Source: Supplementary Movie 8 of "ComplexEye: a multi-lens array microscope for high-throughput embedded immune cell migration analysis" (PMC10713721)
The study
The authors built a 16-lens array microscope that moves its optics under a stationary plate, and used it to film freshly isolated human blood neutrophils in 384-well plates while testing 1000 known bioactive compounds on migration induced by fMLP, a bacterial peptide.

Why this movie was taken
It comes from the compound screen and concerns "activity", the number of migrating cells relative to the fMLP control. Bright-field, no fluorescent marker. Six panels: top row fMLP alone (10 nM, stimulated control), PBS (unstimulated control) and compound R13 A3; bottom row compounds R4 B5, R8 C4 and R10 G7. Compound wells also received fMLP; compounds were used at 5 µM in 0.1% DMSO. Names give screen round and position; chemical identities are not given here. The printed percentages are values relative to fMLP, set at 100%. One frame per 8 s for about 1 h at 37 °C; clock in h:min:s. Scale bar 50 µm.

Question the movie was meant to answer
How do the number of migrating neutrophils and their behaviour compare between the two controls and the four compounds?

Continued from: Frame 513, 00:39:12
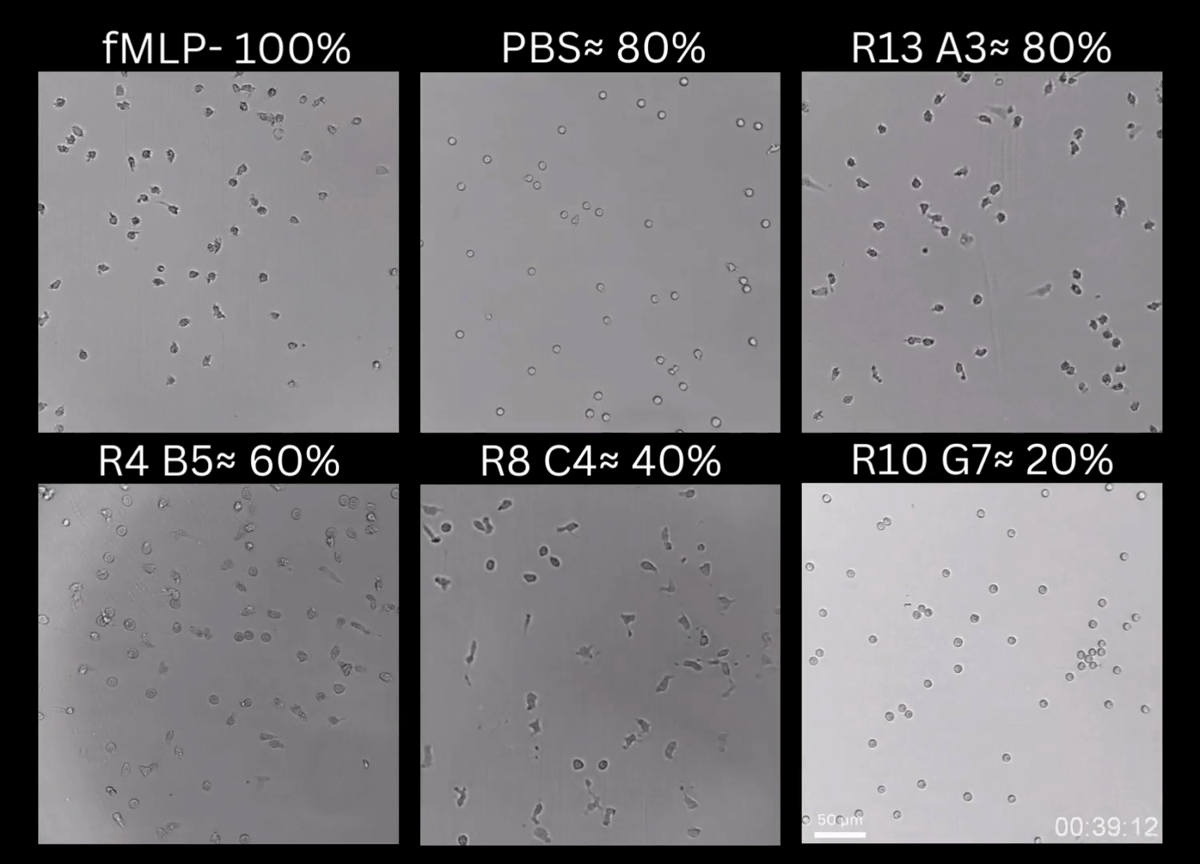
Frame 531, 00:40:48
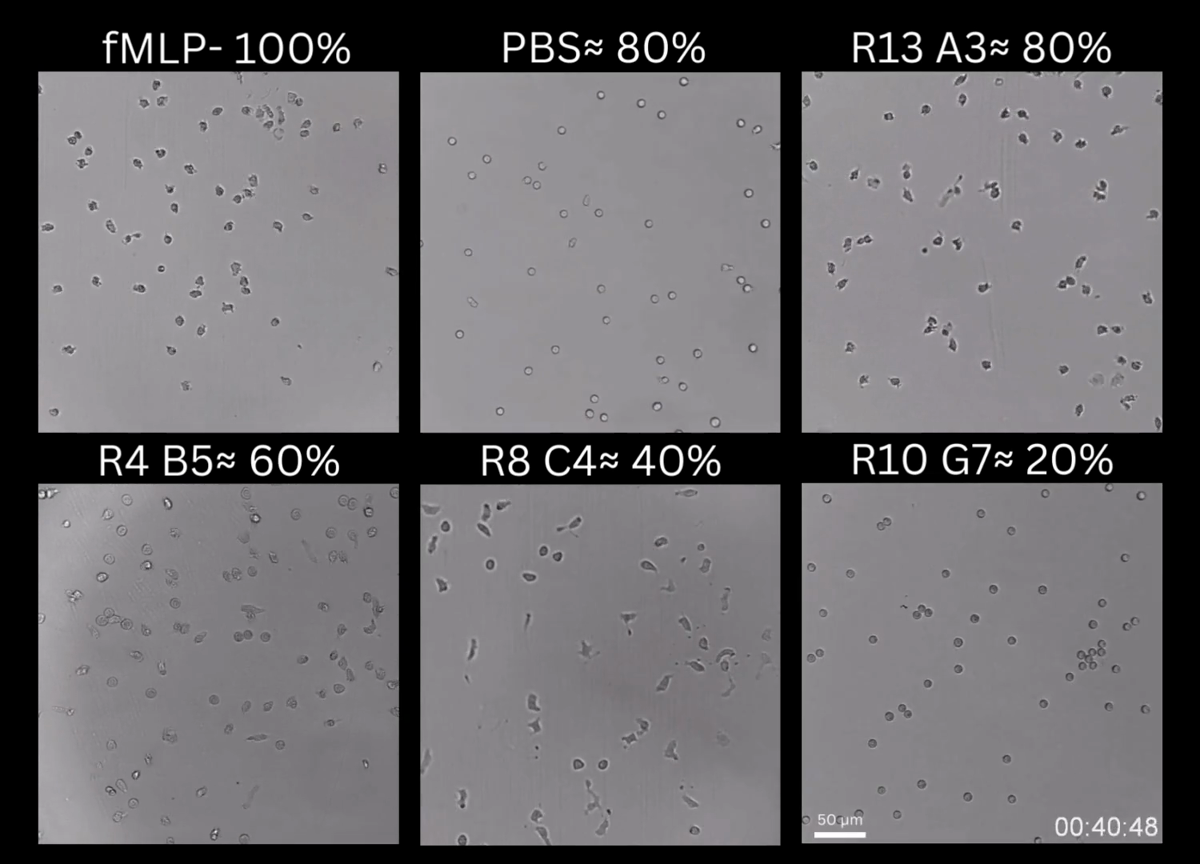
FMLP-stimulated neutrophils stay crowded around the pale stationary cell: about nine lie within 60 µm of it, much as at the start of these 96 s, while individual members change. I had treated crossing traffic as sufficient, but the density there is above that of most of the well, so local attraction becomes somewhat likelier. In other work, dying cells can help draw neutrophils together through LTB4 relay [PMC9038224]; here, chance, uneven cell density or surface adhesion could do the same. The round cell stays put.

In PBS, a central sphere elongates almost in place while an irregular neighbour appears to travel roughly 20 µm, and a round cell elsewhere shifts about 15 µm. Spontaneous activation thus continues in a minority.

R13 A3 cells redistribute widely, with a few flattened and pale. In R8 C4, crowded cells rearrange their extensions locally, but the star-shaped cell, thin spindle and compact pair keep their sites, and shed tail pieces stay where they were left, as a strongly adhesive rear would predict. R4 B5 remains mixed, and R10 G7 is unchanged.

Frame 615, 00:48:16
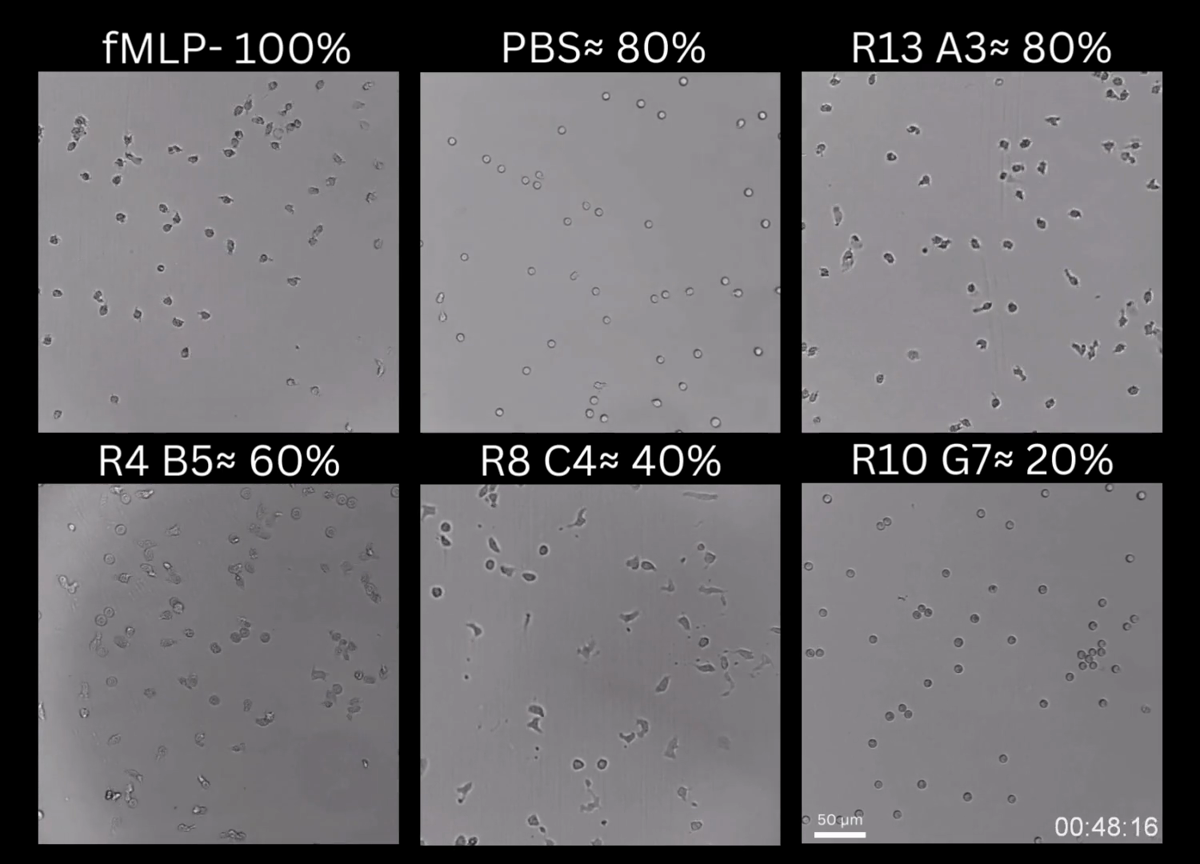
In PBS, neutrophils switch between crawling and rounding, so the active minority is not fixed. One elongated cell near the lower edge ends about 67 µm away after a path of about 85 µm, roughly 11 µm/min, and stops beside resting spheres. Another travels about 45 µm and ends compact. A cell that looks round at both ends of the interval has moved 30 µm, and two touching spheres shift 10-15 µm, one showing a small protrusion, so brief activity may escape single views. Such episodes, probably from priming, would let a count of migrating cells rise toward 80% even though most rest at any moment.

Under fMLP, cells still crowd near the pale cell after seven minutes, although others have dispersed elsewhere. Lasting occupancy favours local attraction modestly, with adhesion or chance still possible.

Two R10 G7 neutrophils lose their smooth round outline and become small, dark and lumpy within a minute or two, probably dying. The others stay intact spheres, so lost viability is now supported for a few cells but not shown for all.

In R8 C4, the star-shaped cell rounds up and spreads again on its site, while the spindle and compact pair stay. R13 A3 redistributes, and R4 B5 remains mixed.

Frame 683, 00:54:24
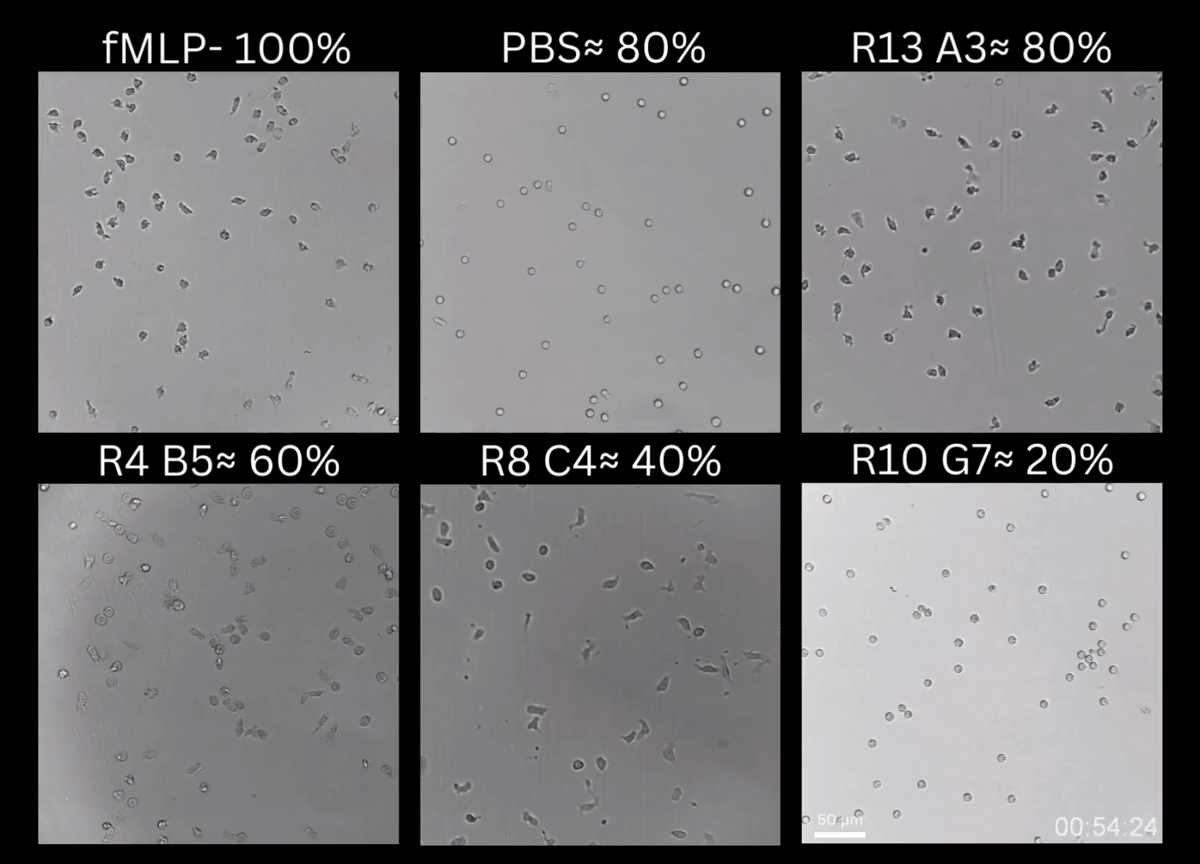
In PBS, the active neutrophils mostly fall back to a round shape after short excursions. The elongated cell near the centre becomes more compact about 15 µm away, and a round cell now lies roughly 35 µm from the nearest vacated site. One cell near the lower edge rounds up beside resting spheres within two minutes but has pushed out a protrusion again by the end, so rounding does not close the cycle. Few elongated or faint cells remain; priming probably supports brief bouts that lapse without the sustained receptor input fMLP should give.

Under fMLP, crawlers disperse widely, yet several still occupy the region of the pale cell, keeping weak attraction possible. The round cell has not moved. R13 A3 still redistributes throughout.

In R4 B5, motile cells collect around the compact row near the centre, as moving and stationary populations meet; chance or adhesion could explain this. In R8 C4, some stretched cells shorten and those on the crowded side rearrange, but the star-shaped cell, spindle and compact pair keep their sites, still pointing to strong adhesion. R10 G7 cells remain in place and mostly round, and the two that condensed do not recover; the final brightening is illumination.

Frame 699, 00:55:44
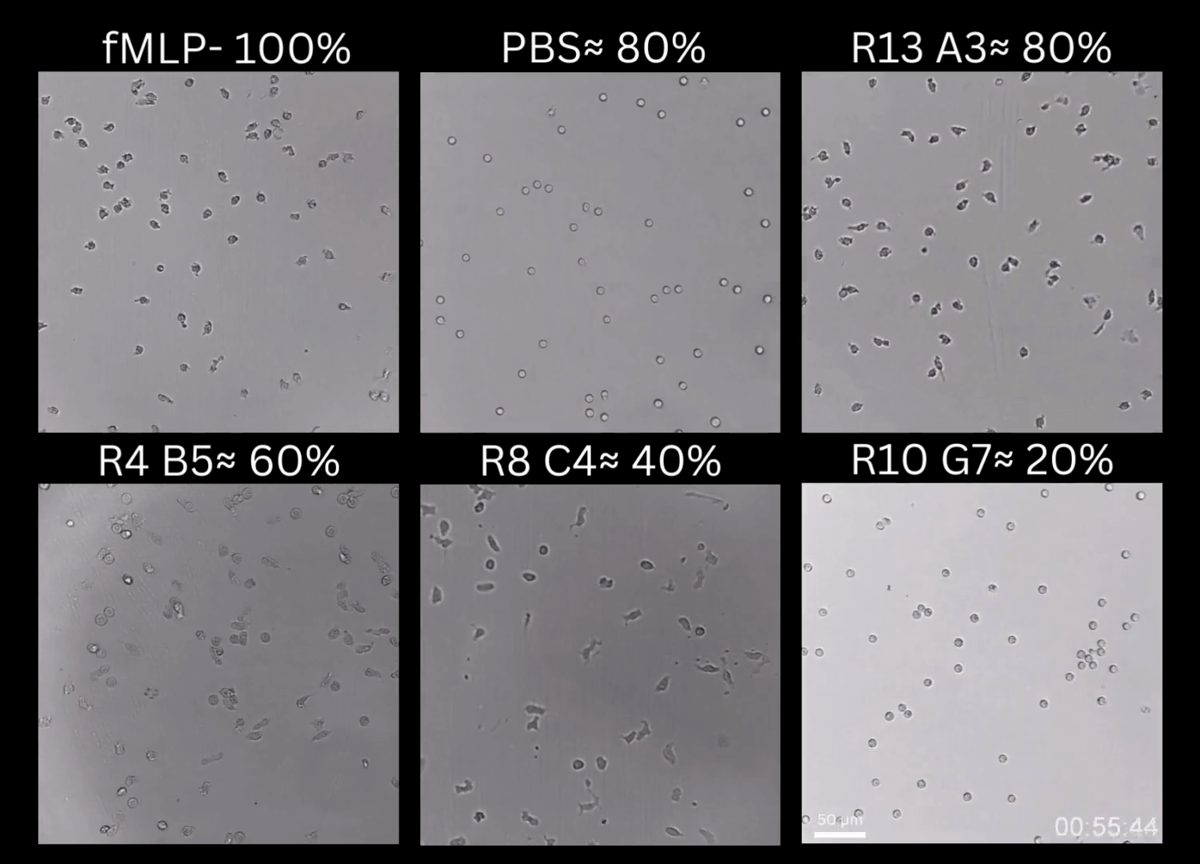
In PBS, several of the last visibly active neutrophils are letting their polarity collapse. The elongated, faint cell near one side becomes a sphere on the spot within 80 s, and a faint cell beside the upper trio also looks round now. The cell in the lower group stays small and irregular with a short protrusion, and one near the top still appears to shift about 25 µm, so activity has dwindled but not vanished. This supports short bouts that lapse without receptor drive, and means the printed 80% cannot describe how many cells are moving at this moment.

fMLP and R13 A3 cells keep relocating, while the round fMLP cell stays put. Near the lower edge of R13 A3, one of two touching cells draws out a thin tail, probably because its rear stays attached while its body advances.

In R8 C4, one irregular cell rounds up in place, while the star-shaped cell, spindle and compact pair keep their sites, so contraction again brings little travel. R4 B5 stays mixed, as motile cells rearrange beside stationary ones. R10 G7 is unchanged.

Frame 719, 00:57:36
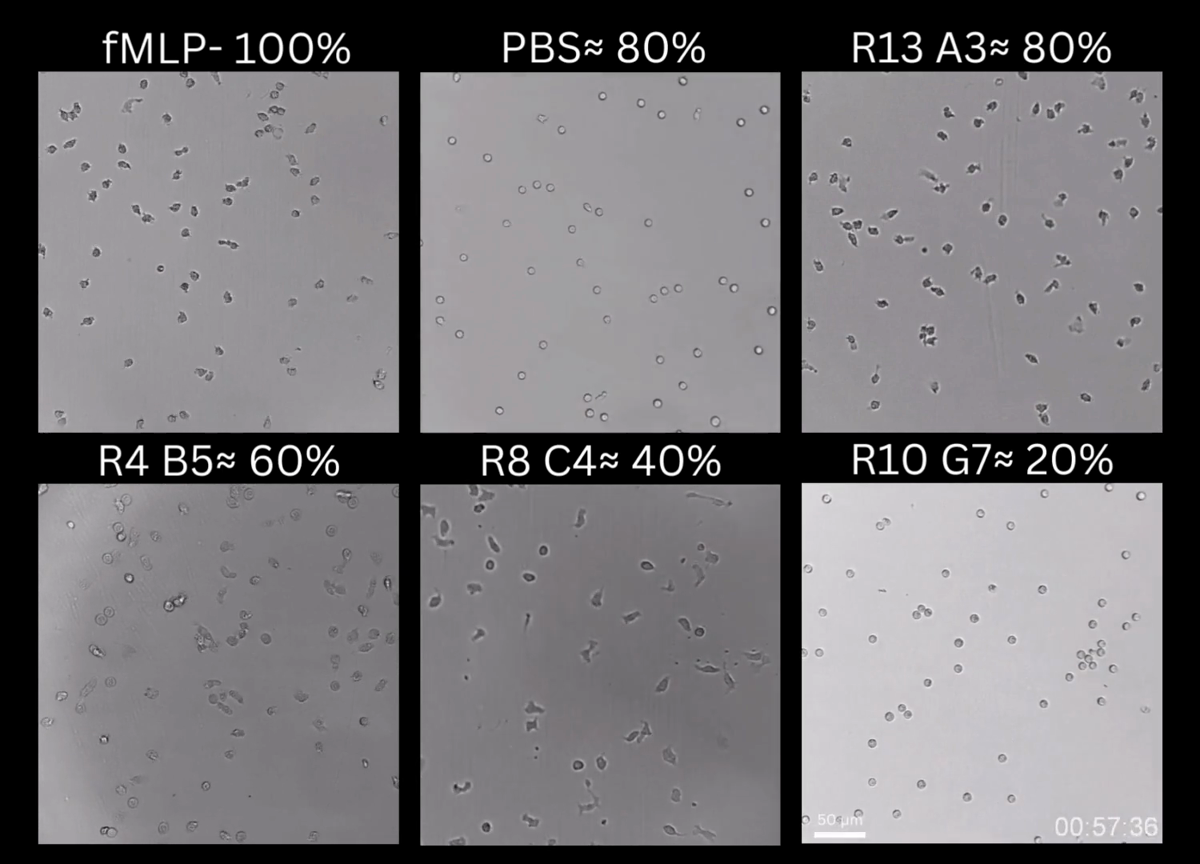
PBS neutrophils can renew their activity. In the lower group, the small cell with a short protrusion stretches into a thin, elongated shape almost in place, and near the top an elongated, faint cell appears about 35 µm from the nearest vacated site, probably the same cell. Activity has therefore not shut down; low-level priming may push different cells briefly over the threshold for polarity.

In R13 A3, several crawlers line up toward the lower edge and then bunch into a tight group of about four, which is followed for only 10-20 s before that well's images stop changing. Chance contact or a short-range signal could explain it, and its persistence is unknown. fMLP cells also redistribute, with a loose file forming near the upper edge; the round cell stays put.

In R8 C4, a compact cell appears to become irregular while advancing about 20 µm, and a bent one rounds up close to its site, so movement is rare rather than abolished. The star-shaped cell, spindle and compact pair remain fixed. In R4 B5, two touching cells become compact and refractile, probably rounding up. R10 G7 is unchanged.

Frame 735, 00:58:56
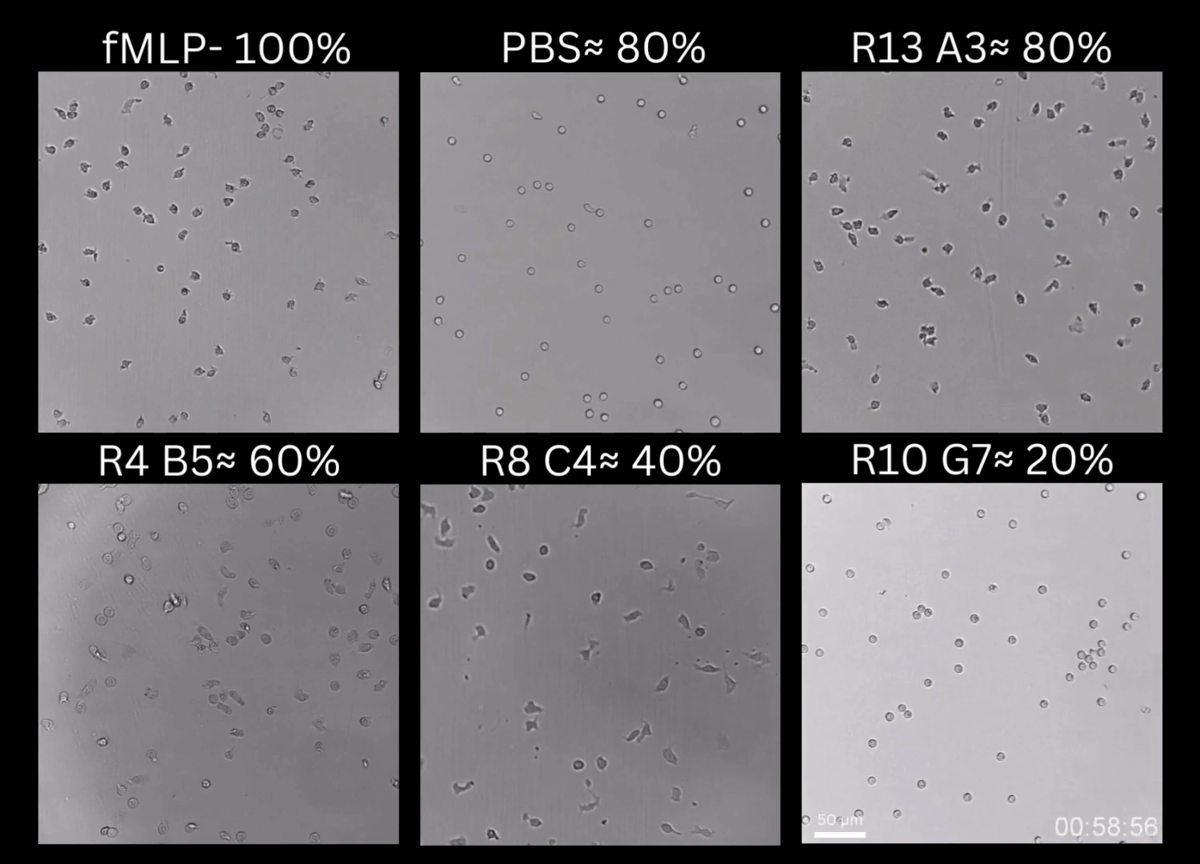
In PBS, neutrophil polarity collapses quickly once it fails: the thin cell in the lower group shortens within about 20 s and is round by about a minute. Activity still continues elsewhere, as the faint, elongated cell near the top crawls steadily for about 17 µm (roughly 16 µm/min), and another keeps its stretched shape beside a central sphere. Short, unsynchronized bouts from low-level priming still fit.

R13 A3 cells keep identical shapes and positions because that well's recording has ended, and fMLP and R4 B5 cells stop changing after about the first 10 s for the same reason. Their stillness therefore says nothing about slowing, and the shape change of the compact, refractile R4 B5 pair is seen only in that short window.

In R8 C4, an irregular cell contracts to a compact body in place, while the star-shaped cell and spindle stay, again suggesting working contraction held back by firm attachment. R10 G7 cells remain mostly round. A few have slid 25-40 µm over the hour, several toward the same side and without protrusions, so this is probably passive slipping; most hold their sites, and the cause of the block stays unresolved.

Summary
Neutrophils crawl when actin pushes out a front and myosin contracts the rear; in other work, fMLP drives this through FPR1 and Gi. Here fMLP cells are already irregular at 00:00:00 and wander without a shared heading, typically ending about 10 µm away after 80 s, apart from one small round cell that never leaves its site. R13 A3 cells start slightly slower but soon travel at least as far and straighter, some trailing long tails (00:32:32-00:34:24). PBS cells are mostly resting spheres with a changing minority that flattens, crawls tens of micrometres and rounds up. R4 B5 keeps wandering spread cells beside stationary ones. R8 C4 cells start fairly compact, become long, bent or tailed, and from about 00:21 leave small tail fragments behind; they contract but travel little, which fits a rear that adheres too firmly. R10 G7 cells stay mostly round and never visibly polarize; a few slip passively, and two condense as if dying (about 00:44-00:48). The recordings end early: R13 A3 near 00:57:25, fMLP and R4 B5 near 00:57:46, PBS near 00:58:40.

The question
The movie answers this largely. In a typical 10-minute span, nearly all fMLP and R13 A3 cells move more than 10 µm from their site, against about 60% in R4 B5, 40% in R8 C4 and under 10% in R10 G7. This agrees with the printed order, although the printed drop to 80% for R13 A3 is not visible. PBS falls from about half of its cells early on to about 15% late, yet roughly three quarters leave their starting site during the hour. A count of cells that ever migrate could therefore approach 80%, but the same hour-long measure gives similar values for R4 B5 and R8 C4, so it does not reproduce the ranking. The same PBS recording is labelled about 25% in the paper's speed movie: many PBS cells move at some time, but slowly or briefly. One field per condition cannot show donor variation, viability or drug target, and the R10 G7 field appears as R10 G6 in the paper's shape movie, so its identity needs checking.

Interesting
First, activity declines in PBS and R8 C4 but not with fMLP or R13 A3. Priming from isolation or plate contact may fade, whereas R8 C4 cells may become stuck. I am confident of the trend, less of the cause; longer tracking on passivated plates, with CD62L and CD11b staining, would test it.

Second, R8 C4 cells tear off their tails (00:21, about 00:30, 00:34-00:39), and small fragments accumulate roughly ninefold, more than with fMLP or R13 A3. A body that severs its rear can contract, so failed rear detachment is likelier than poor traction. Blocking ROCK or myosin II also elongates neutrophils [PMC9630475], and uropods can normally detach as trails [PMC7806483], so the target stays open; β2-integrin blockade, traction microscopy and phospho-myosin imaging could separate these.

Third, fMLP crawlers crowd around a pale, stationary cell at about twice the well's typical density, with no single clear peak. A damaged cell may attract others through LTB4. Confidence is low, since uneven density or adhesion could explain it; a viability dye, simulated random encounters and an LTB4-receptor (BLT1) antagonist would help.

